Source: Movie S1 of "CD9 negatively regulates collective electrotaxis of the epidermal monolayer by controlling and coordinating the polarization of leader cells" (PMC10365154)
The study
The authors grow HaCaT cells (immortalized human keratinocytes) as monolayers in a chamber, apply direct electric fields (EFs) through salt bridges, and use time-lapse imaging, drugs and genetic manipulation to study how the cells of a sheet behave in a field.

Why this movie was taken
It is part of the basic description of untreated HaCaT monolayers at different field strengths. Two transmitted-light time-lapse panels, with no fluorescent marker, are shown side by side: left, labelled NO EF; right, labelled EF 200mV/mm, with a printed arrow running from + (left) to - (right) to give the field direction. Red curves with yellow arrowheads are cell tracks added by the authors. The methods state 6 h of EF stimulation, but the frame interval and the length of this movie are not given. There is no clock or scale bar in the frames shown.

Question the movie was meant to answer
How do the cells of the monolayer move with and without an applied electric field?

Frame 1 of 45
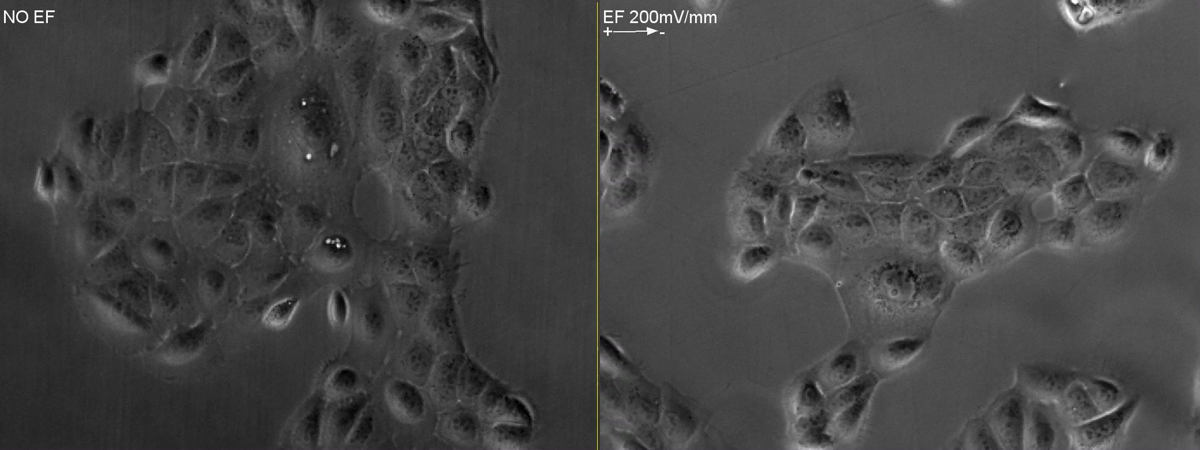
These HaCaT keratinocytes live as cohesive epithelial islands: each cell grips the substrate through integrin adhesions, crawls by actin-driven lamellipodia, and is tied to its neighbours by cadherin junctions and desmosomes, so pulling by one cell is passed to the next. In intact skin, ion transport maintains a voltage across the epidermis; a wound short-circuits it, creating a lateral field with the wound as cathode, measured at 42-100 mV/mm [PMC4437307], so the field used here is strong. Keratinocytes tracked singly usually migrate toward the cathode [PMC4437307, PMC7163358], but HaCaT sheets have been reported to go toward the anode [PMC7753989]. The experiment asks whether joined cells move as a unit, with the cathode lying to the right of the stimulated island, and how an unstimulated island behaves.

At the start, both groups are patches with free edges rather than a closed sheet, so cells could also spread outward without any field. Most cells are flattened and closely apposed, with clear borders between neighbours, while some at the margins are rounder and bright-rimmed, probably less spread. In the stimulated island, a very large, thin cell with two nucleoli bridges to a smaller cluster below; its smooth, concave free edge suggests contractile actin tension between adhesion points. Neither island shows an obvious common polarity, and no tracks are drawn yet, so this is the baseline.

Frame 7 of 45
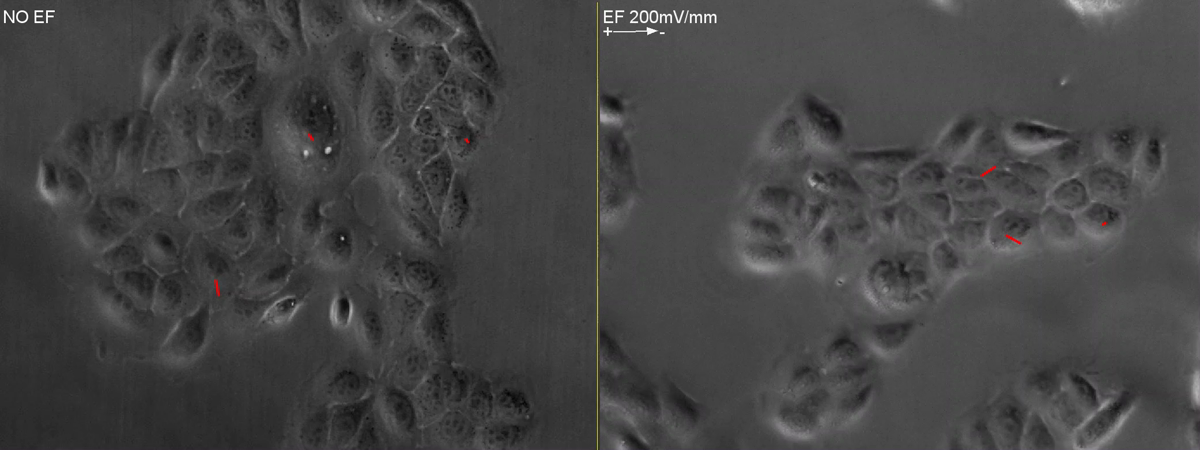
Early in the field, the stimulated island draws itself together and, by frame 7, begins to shift toward the anode. For the first few frames its cells show no net movement along the field; then the interior and cathodal cells begin to edge anodally, while both ends of the island stay near their starting positions. Its marginal cells sit closer in, some with thicker, brighter rims. The very large cell appears to pull in its thin skirt: its concave edge fades and its body looks rounder and thicker, fitting the actin tension suggested earlier. Focus also softens, so a very thin lamella could be hidden. Actomyosin contraction passed through the junctions probably drives this compaction, but the movie cannot say whether the field triggers it.

The tracks, redrawn only every fourth frame, are still short; those of the two more central cells point toward the anode, so there is no cathodal bias.

The unstimulated keratinocytes move locally and independently: a round cell at the upper margin elongates against its neighbours, a thin protrusion appears at the lower margin, and the short tracks share no direction.

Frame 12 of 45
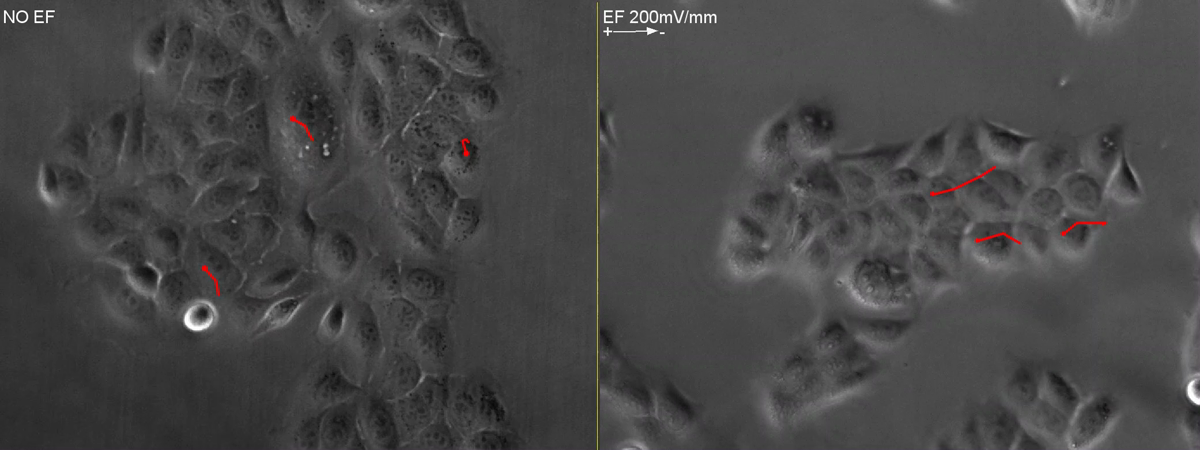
The stimulated island now travels steadily toward the anode, opposite to the cathodal migration reported for singly tracked keratinocytes. Its pace rises from the first small shifts to a nearly constant speed by about frame 10, so the cells need several frames to convert the field into directed crawling. All three tracks lengthen toward the anode, and unmarked cells follow: the flattened cell on the upper margin and the large rounded cell shift the same way, while the cathode-facing end recedes and the anode-facing end advances. A stationary speck argues against stage drift. The early compaction may have been partly the start of this movement. Neighbours largely keep their order, so junctions probably transmit traction through the group. At the cathodal end, a marginal cell becomes triangular, as expected of a trailing cell under tension. How the field sets this direction cannot be seen here.

Unstimulated keratinocytes make shorter excursions: two tracked cells drift obliquely the same way, while the third barely leaves its start. A tapered marginal cell withdraws its attachments and becomes a bright sphere, probably mitotic rounding, though detachment or death is possible.

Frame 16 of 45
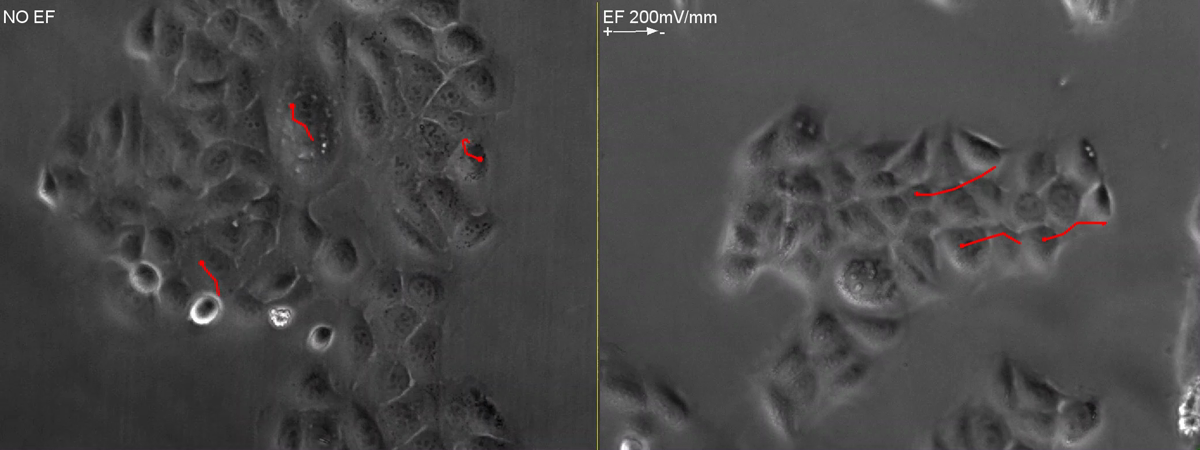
The stimulated island keeps moving toward the anode as a connected group. All three tracks lengthen that way, and unmarked neighbours move with them. The cathodal end withdraws steadily and farther than the anodal edge advances, so the group is still shortening as it travels. The triangular cell stays attached and is drawn in with the cells ahead of it, fitting the idea of a trailing cell towed through junctions while its rear adhesions release. The large rounded cell and the smaller cluster below it lag behind the cells above, so the bias is not uniform.

The unstimulated keratinocytes gain little net distance: one tracked cell turns sharply, while the other two creep onward.

At their lower margin, a spindle-shaped cell abruptly contracts into a granular, blebbed body, probably apoptosis. Two neighbours also round up, and the earlier sphere remains undivided, so mitosis is unconfirmed. A smooth sphere at the cathodal side of the stimulated field pinches into two lobes with blebs at their outer ends. Blebs also form at the poles of dividing cells [PMC8065111], so this looks more like division than death.

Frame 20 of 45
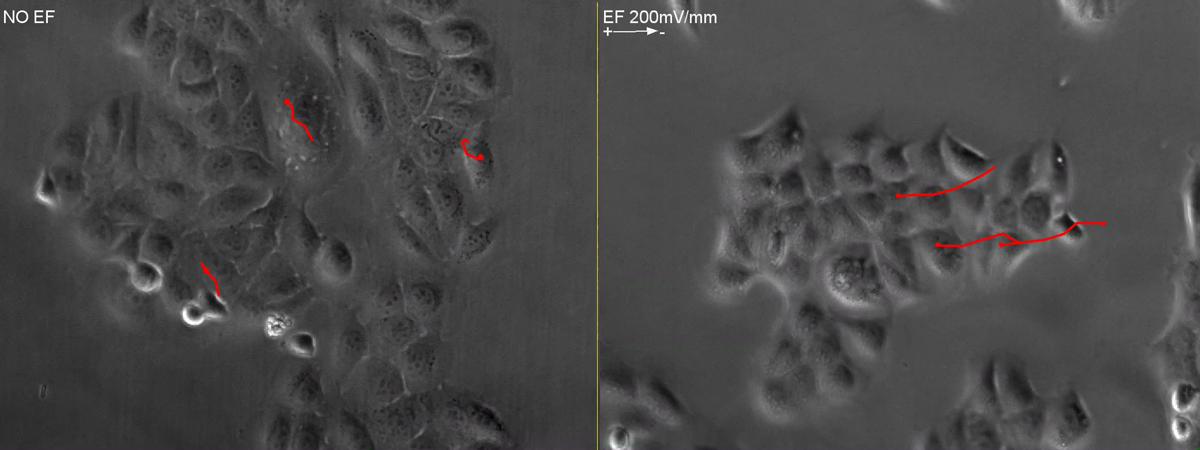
The stimulated island continues toward the anode, with its cathodal side catching up. The cathode-most tracked cell gains about twice the distance of the two tracked cells ahead of it, whereas the anodal margin advances only slightly. The triangular trailing cell loses its broad base and becomes a small, dark, tapered body drawn close to its neighbours, as expected if rear adhesions release under actomyosin tension while junctions hold. The movement is therefore translation combined with shortening. A separate group on the cathodal side extends a thin margin toward the anode, suggesting active protrusion that way and arguing against mere contraction of one island. In that group, the blebbing two-lobed cell smooths into two bright daughters, which confirms division and shows that the field does not stop cells from dividing.

The unstimulated tracked cells barely progress. One rounded cell at their lower margin splits into two; one daughter soon darkens and tapers as it begins to respread, while the other stays round. This confirms mitosis for that cell, left unresolved earlier. A neighbouring sphere remains undivided, and the granular blebbed cell does not recover, consistent with death.

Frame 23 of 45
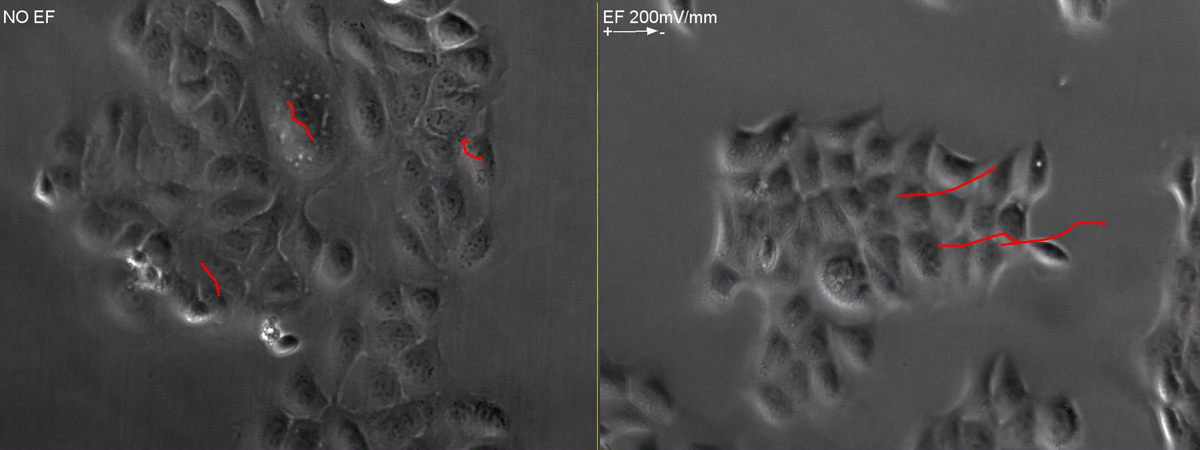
The stimulated island keeps shortening toward the anode, and strain now concentrates at its cathodal end. The cathodal marginal cells move farther anodally than the large rounded cell, while the anodal margin advances only slightly; the tracks, redrawn only every fourth frame, add nothing here. The tapered trailing cell swings round into a bright-rimmed spindle, attached mainly by its anodal tip. A gap widens between it and the marginal cell above, leaving a taut, bright free edge. Probably part of their junction yields under tension while the remaining contact still tows the cell; active crawling by the trailing cell could contribute. In the cathodal group, the two daughters flatten into elongated cells.

The unstimulated keratinocytes show little net displacement. The undivided sphere at their margin elongates, pinches and becomes two small bodies covered in blebs. A pinch followed by paired bodies fits a blebbing division better than apoptosis, and respreading would settle it. Nearby, the remaining round daughter loses its bright rim and seems to begin respreading.

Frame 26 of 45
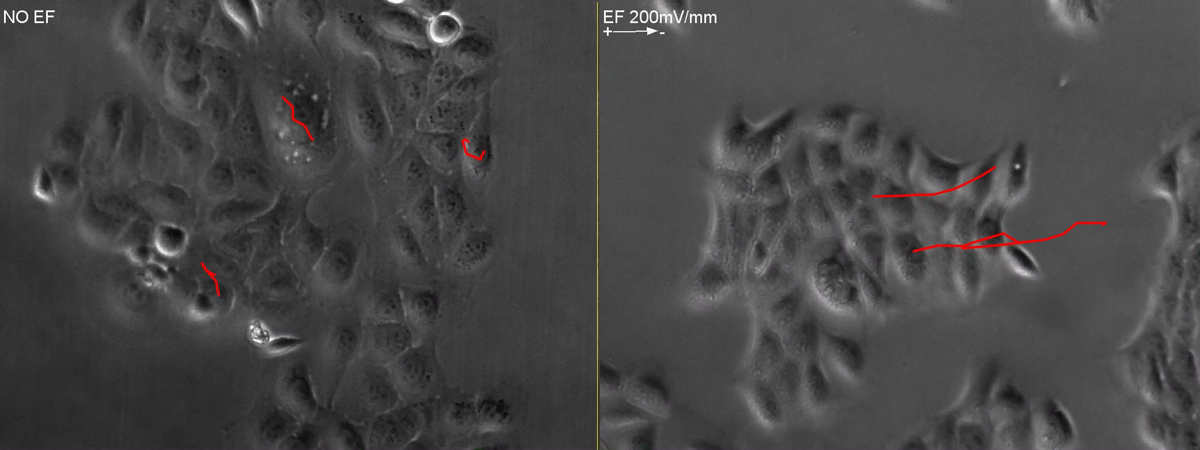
The stimulated keratinocytes keep travelling toward the anode at an unchanged pace. The anodal margin now advances by roughly as much as the large rounded cell, while the cathodal marginal cells gain about twice that distance; the island is therefore truly translocating while it still shortens. The spindle-shaped trailing cell keeps pace, anchored by its anodal tip, and the free edge above it bows inward, so the remaining junction probably carries the towing load. Neighbouring groups also shift toward the anode, making a shared directional response likelier than contraction of one island.

The unstimulated keratinocytes still move little and without a common heading; one track hooks back on itself. A cell at their upper margin contracts from an angular shape into a bright-rimmed sphere, possibly entering mitosis. At the lower margin, the two blebbing bodies separate and one already dims and flattens, strengthening the case for division. The dark cell beside them rounds into a smooth sphere, probably also preparing to divide.

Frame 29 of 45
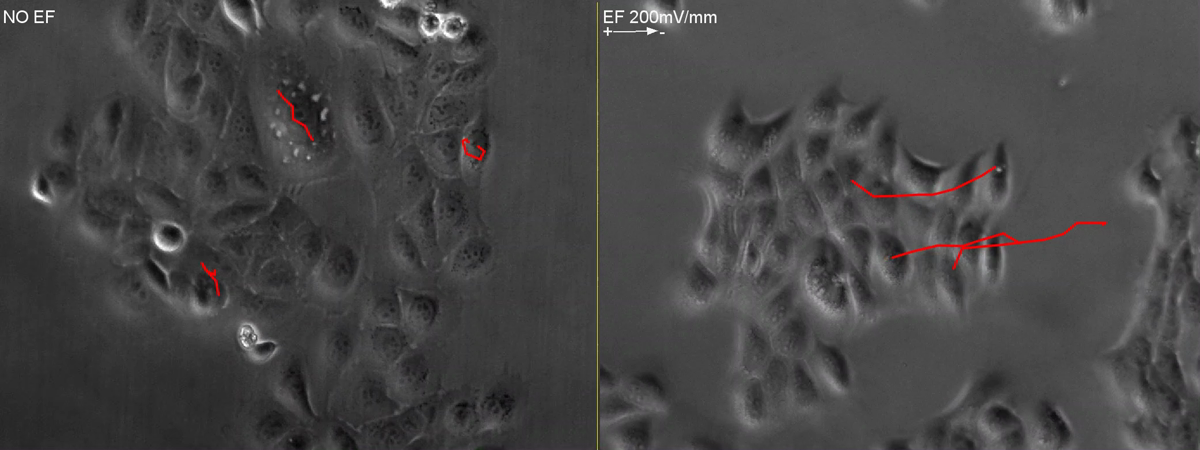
The stimulated keratinocytes continue toward the anode, and the trailing cell now rejoins the group. Its towed spindle contracts abruptly into a compact, bright-rimmed body beneath the marginal cell, then re-elongates across the field axis. This fits final release of its rear adhesion and recoil along the surviving contact, followed by reattachment. Many cells of the island, once stretched along the field, now lie crosswise to it. HaCaT cells also change from irregular to ordered arrangement in a field of this strength in other work [PMC7163358], but crowding or edge tension could do the same here. The tracks bend, one turning obliquely and one nearly perpendicular; the kink overstates the deviation, since that cell's body slides obliquely while still gaining toward the anode.

The unstimulated tracked cells remain local, one curling back almost onto its starting point. The sphere at their upper margin elongates and splits into two bright cells, confirming the suspected mitosis. At the lower margin, the blebs disappear and a smooth, tapered cell spreads in their place beside the sphere, as expected of a daughter respreading after division.

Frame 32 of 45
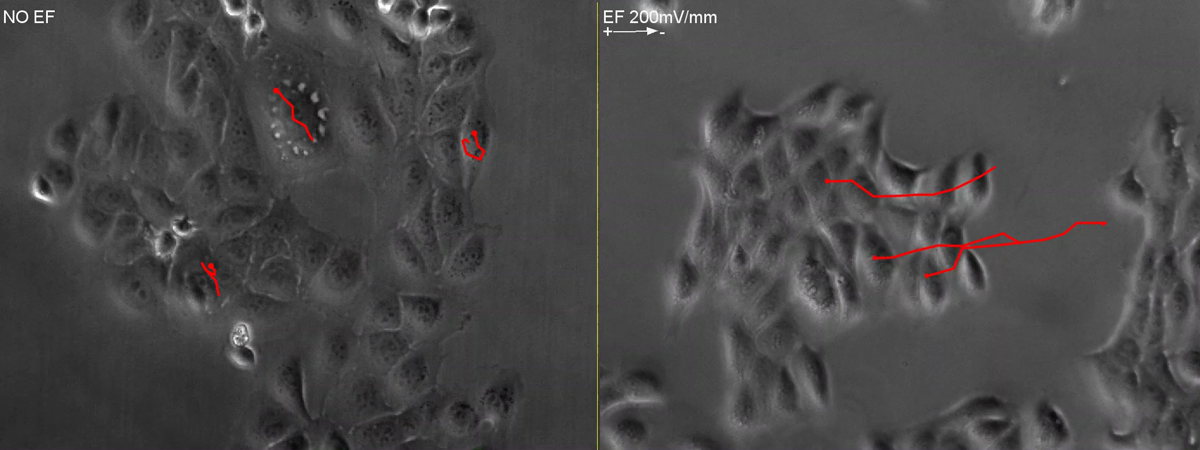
The stimulated keratinocytes keep moving anodally as one group: all three tracks extend that way, including those that had turned oblique or nearly perpendicular, so those detours were temporary. The cathodal marginal cells advance about twice as far as the large rounded cell, and the anodal margin also moves forward, so the island still translocates with only slight shortening. The smaller cluster below, which lagged earlier, shifts anodally too, and the separate cathodal group extends its thin margin further toward the anode. Active crawling by many cells, coupled through junctions, explains this better than towing alone. The trailing cell stays with the group, still elongated across the field.

The unstimulated tracked cells gain almost nothing. The smooth sphere at their lower margin erupts into blebs as it pinches, then becomes two small, irregular bright bodies, the same sequence as the earlier blebbing division beside it; respreading would confirm this. At the upper margin, the new daughters lose their paired spherical shape and probably begin respreading.

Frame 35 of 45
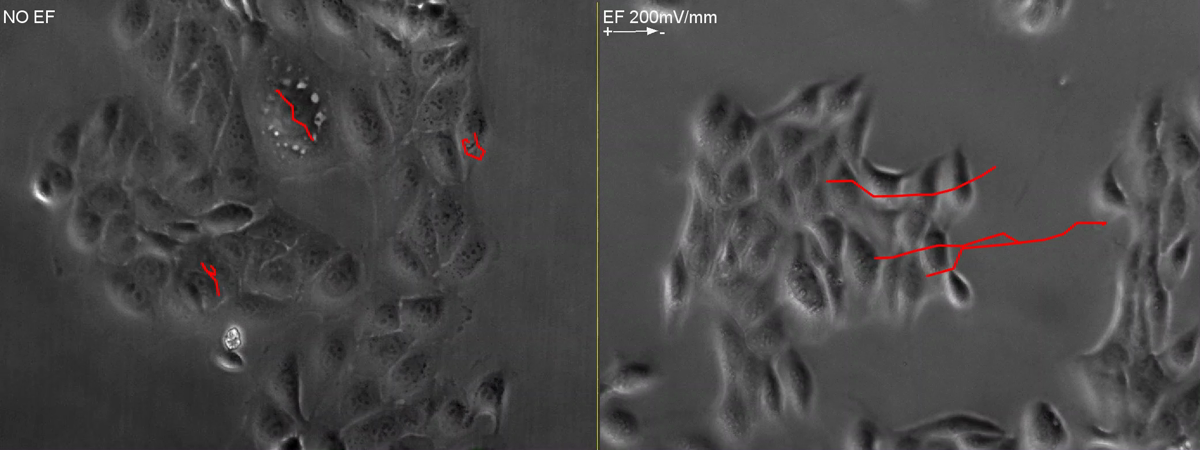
The stimulated keratinocytes keep travelling toward the anode, again shortening as they go: the cathodal marginal cells and the interior gain the most distance, the large rounded cell less, and the anodal margin least. The lower cluster and the separate cathodal group shift the same way, keeping the directional bias shared. Cells across the island are now at their most crosswise to the field, so the group has become narrow along the direction it travels. The trailing cell swings away from the free edge into a bright-rimmed teardrop hanging by its tapered tip. Probably its broader contact has loosened again while a small junction still tows it, so its reattachment was partial.

The unstimulated tracked cells hardly move. Among their neighbours, a pair of irregular bright cells abruptly loses its rims and flattens into elongated, dark cells. Such respreading favours a completed, blebbing division over apoptotic fragmentation for that pair. The granular bright body at the lower margin stays rounded beside a tapered cell, with death likely.

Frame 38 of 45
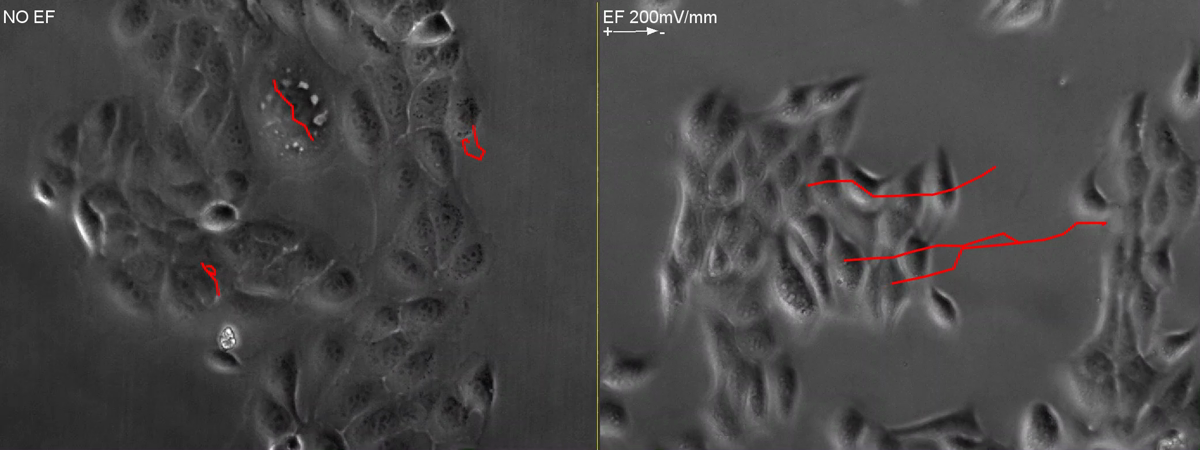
The stimulated keratinocytes keep moving toward the anode, with the interior and cathodal cells still gaining on the anodal edge, though by less than before because the front cells have sped up. The large rounded cell moves somewhat less than the cells above it at the same level along the field, so neighbours are crowded on its cathodal side and lie narrow and slanted against it. It may act as a partial brake, or simply crawl more slowly. The trailing teardrop shifts anodally but lags, and its tapered tip becomes too thin to follow to the cell above, so its junctional tether is failing or has become very fine. The separate cathodal group also shifts anodally, so the bias is still shared.

The unstimulated tracked cells again make only tiny local movements. One dark, spindle-shaped neighbour contracts into a bright-rimmed oval, perhaps entering mitosis, and an upper-margin cell also gains a thick bright rim. The granular body does not respread, further favouring death.

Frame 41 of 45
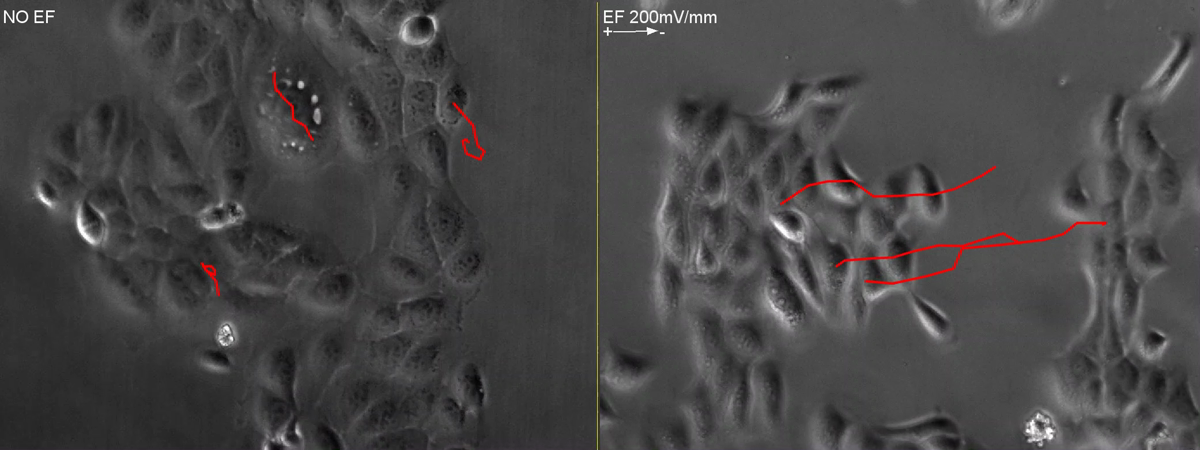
The stimulated keratinocytes move toward the anode more evenly than before: most of the anodal margin now advances nearly as far as the cathodal cells, and only its corner cell lags, so the island shortens little in this interval. Crowding is now local. The large cell moves about half as far as the cells above it, and beside it one crowded cell shrinks into a thick, bright-rimmed body, either partly squeezed off the substrate or rounding for division. The trailing cell stretches into a long spindle whose thin tip again reaches the marginal cell, so its tether had persisted or re-formed. That marginal cell's edge is drawn out and bright, as expected under pull. In the separate cathodal group, the anode-facing cell spreads toward the anode. A nearby lower cell rounds, then erupts into blebs over its whole surface without pinching: probably death, though blebbing division remains possible.

One unstimulated tracked cell makes an unusually long step along the margin, mostly perpendicular to the field axis used in the other panel; the other two barely move. The bright oval becomes two-lobed, supporting mitosis, while the upper-margin cell rounds into a sphere, possibly preparing to divide.

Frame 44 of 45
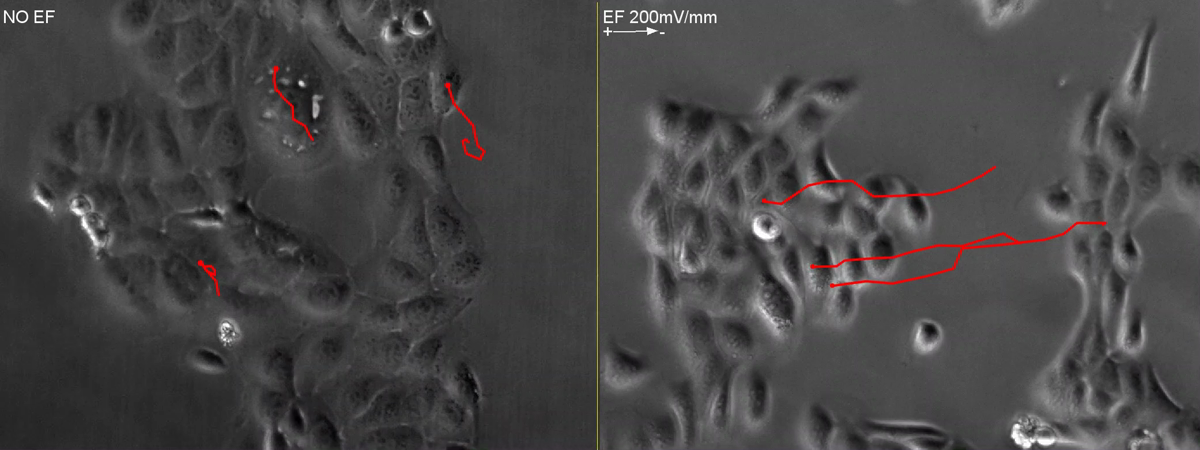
The stimulated keratinocytes end this stretch still travelling toward the anode as a joined group, but they leave their trailing cell behind. Its thin tip lets go of the marginal cell, and it recoils into an isolated, bright-rimmed sphere that gains almost nothing toward the anode while the island moves on. This supports towing through a junction, although rounding for division would also stop it. All three tracks extend anodally and the anodal margin advances about as far as the cathodal cells, so the island translocates more than it compacts. The crowded cell beside the large one becomes a full sphere yet moves with its neighbours, probably carried by them; mitosis or extrusion remain open. The separate cathodal group also shifts anodally. The blebbed cell beside it swells one large, smooth bleb and does not pinch into daughters, favouring death.

The unstimulated island keeps proliferating and moves little. Its upper-margin sphere splits in two, confirming mitosis; the two-lobed cell separates and begins flattening, and another bright marginal cell splits into blebbing bodies, probably daughters. One tracked cell continues along the margin. Unstimulated tracks remain several-fold shorter, assuming equal scale.

